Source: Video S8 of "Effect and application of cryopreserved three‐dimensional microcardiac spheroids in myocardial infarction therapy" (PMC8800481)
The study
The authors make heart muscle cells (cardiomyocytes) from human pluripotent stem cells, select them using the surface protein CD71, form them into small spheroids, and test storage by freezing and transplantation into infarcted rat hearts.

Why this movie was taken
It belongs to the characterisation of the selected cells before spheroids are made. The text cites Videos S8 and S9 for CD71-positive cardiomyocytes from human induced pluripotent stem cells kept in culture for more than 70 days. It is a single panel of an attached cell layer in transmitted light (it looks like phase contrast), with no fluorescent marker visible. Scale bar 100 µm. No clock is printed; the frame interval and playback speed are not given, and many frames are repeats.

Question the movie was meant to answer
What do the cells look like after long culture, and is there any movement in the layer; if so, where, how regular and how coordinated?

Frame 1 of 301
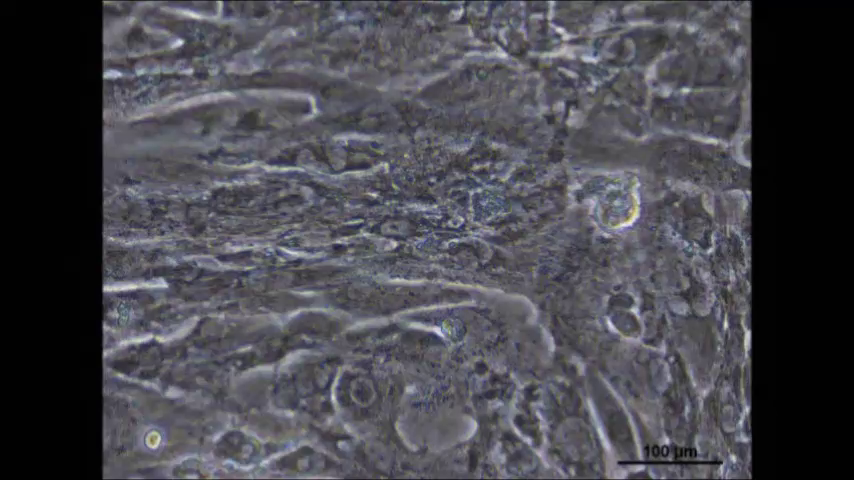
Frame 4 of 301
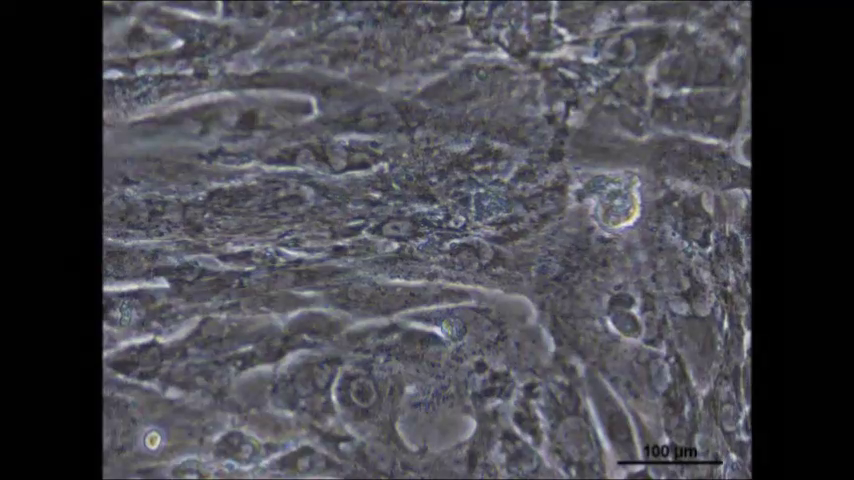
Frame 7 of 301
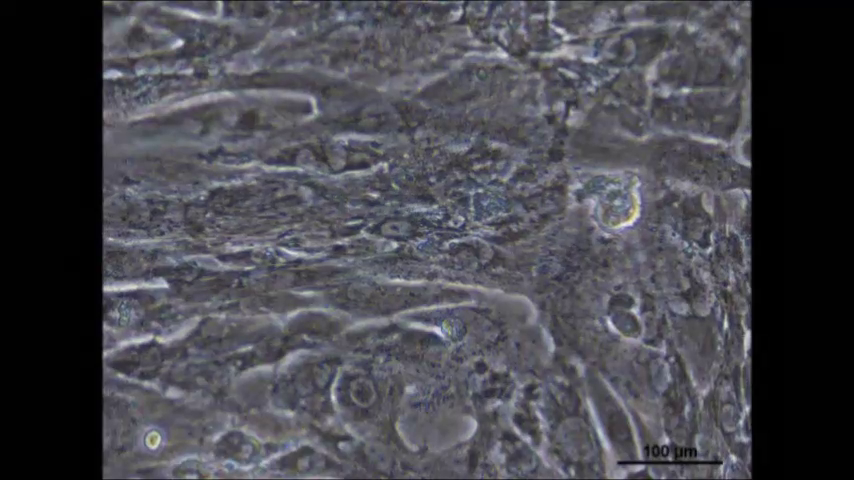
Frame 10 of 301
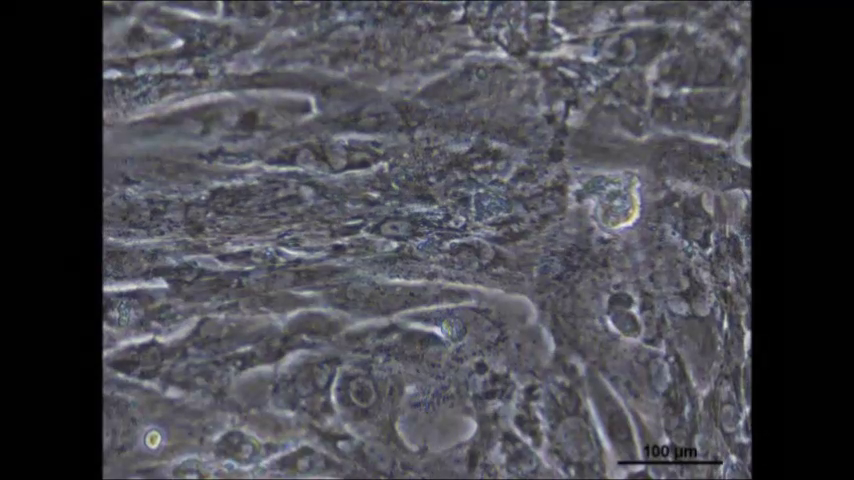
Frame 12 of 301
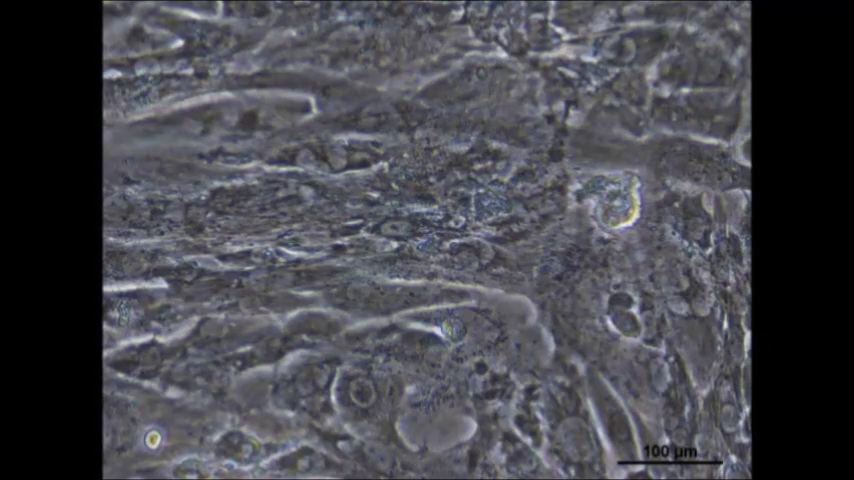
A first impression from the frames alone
The two-to-one pattern and its slips could come partly from sparse sampling of a brief twitch. Many frames are repeats: frames 10 and 12 look like one image, while 1, 4, 7 and 10 differ. If an image is held about three frames (my estimate), a 10.4-frame beat holds about three and a half images, and two beats hold about seven. Successive beats would then be sampled half an image apart, so a twitch shorter than an image interval could be caught on one beat and missed on the next, and slow drift of that phase would give slips. The band, shortened for about half the cycle, would be caught every time. This rival explanation predicts the same pattern with no skipping at all, so it should be excluded first.

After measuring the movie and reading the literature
One heart cell truly skips alternate beats
One heart muscle cell in the layer shortens on about every second beat of its neighbours, and too few pictures cannot explain it, because at the same moment of the beat the cell is shortened on one beat and slack or stretched on the next.

The question was whether a granular cell that seems to contract on every second beat really skips, or whether there are too few distinct pictures to catch a short twitch each time.

What could not be tested comes first. There is one cell in one movie; the other movies offer no like-for-like check. After frame 172 there are no same-phase pairs, so later slips are provisional. Nothing here measures voltage or calcium.

The premise is sound. The 301 frames hold 115 distinct images, one every 2.6 frames. The tissue beats every 10.42 frames, so each beat is seen in about four images.

The conclusion does not follow. If the cell twitched on every beat, its shape would depend only on beat phase. In frames 1-172 it shortens on 8 of 8 even beats and 0 of 8 odd beats. At matched phase it is 5.9 percentage points more compact on even beats, in 25 of 26 pairs (permutation p=0.0007). Tissue beside it, the band and the other granular cell show no alternation in the same images, which removes codec and drift artefacts. None of 8,000 simulated once-per-beat series, sampled at the real image times, gave so large a difference. Beat phase predicts about 70-88 % of the motion of eight other regions but at most 13 % for this cell; two structures touching it are intermediate.

Some results cut the other way. Three of 11 events rest on one image, so twitch length is poorly known. Depending on threshold, 13 to 15 of 28 beats count as events. Same-phase variance of area strain alone would not exclude a half-frame twitch. A 1:1 component is present in the cell, probably passive, and the first flow signal gave irregular events.

On skipped beats 11 of 15 images show negative strain. I infer passive stretching by neighbours. Events keep one phase of the tissue's beat (R 0.87), which favours a coupled 2:1 response, but a locked slower pacemaker remains possible. Frames 173-250 look like odd-beat shortening after an even-beat start, so at least one parity flip is likely.

The paper reports neither rhythm nor skipping in the text and passages read; Figure 1 shows other material, and the Figure S2 images could not be opened. The nearest paper maps local rhythm differences in rat cultures. 2:1 response in heart cells is textbook. The main value is removing an artefact, so interest is low.

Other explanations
1. Sparse sampling creates the 2:1 pattern (the hypothesis tested): 0.02. For: only about 4 images per beat; 3 of 11 events on one image. Against: 25 of 26 matched pairs, 0 of 8,000 simulations, controls without alternation.
2. Sampling distorts heights and apparent slip positions without creating the alternation: about 0.5 that at least one weak beat is misjudged. Beats 16 (2.6 %) and 26 (2.5 %) change class with the threshold.
3. Purely passive dragging: 0.05. Neighbours alternate nowhere, but a 1:1 passive component is present in x strain and dx.
4. Free-running slower oscillator: 0.15. Against: one band phase (R 0.87). Its p value assumes independent events and passive motion may bias phase, so I do not rely on it. For: a fixed half-rate clock fails over the whole movie (0.38, against 0.97 in frames 1-172).
5. Codec, splice or focus artefact: excluded as the main cause, since controls share the images.

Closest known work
Nearest: PMC8886216 (opened in passages): phase-contrast video of beating rat heart cells, with maps of regions whose activity departs from the rest; it notes limited time resolution as a possible weakness. Same: label-free detection of a locally different rhythm. Differs: rat, 30-100 fps, and no single cell at 2:1 in the passages read.
PMC517946 (opened): two independently beating rat myocytes synchronise after contact, one stopping and then following the other. Differs: ends at 1:1.
PMC4452796 (opened in passages): pauses and unstable spontaneous rhythm in rat monolayers; no 2:1 cell in the passages read.
PMC4710702 (opened in passages): calcium synchronisation in hiPSC-CM clusters, 14.7 fps; no 2:1 cell in the passages read.
PMC12259345 (abstract only): model in which weak coupling lets cell variability destabilise the beat.
2:1 response in heart cells is established knowledge. Left as new: only this instance, one cell in a long-cultured hiPSC-CM layer.

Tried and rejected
First flow component after removing the 1:1 part: mixed translation; its 12 events were irregular (1.7-3.9 beats apart), their phases scattered, and beats taken as eventless by it included clear shortenings by area strain. It does not support the clean event list and was replaced by affine area strain. Granule darkness: no clean slow line, four similar ones at 18-24 frames. y-only strain gave 11 events with some beats missing, x-only gave 15 with extra ones at 83 and 178. Harmonic and half-frequency phase fits did not give one curve. Whole-movie parity is weaker (3.2 points, 60 of 78 pairs, p=0.003), as parity flips would give. Seven codec-refresh or small-change splits were dropped from the image list; the result held.

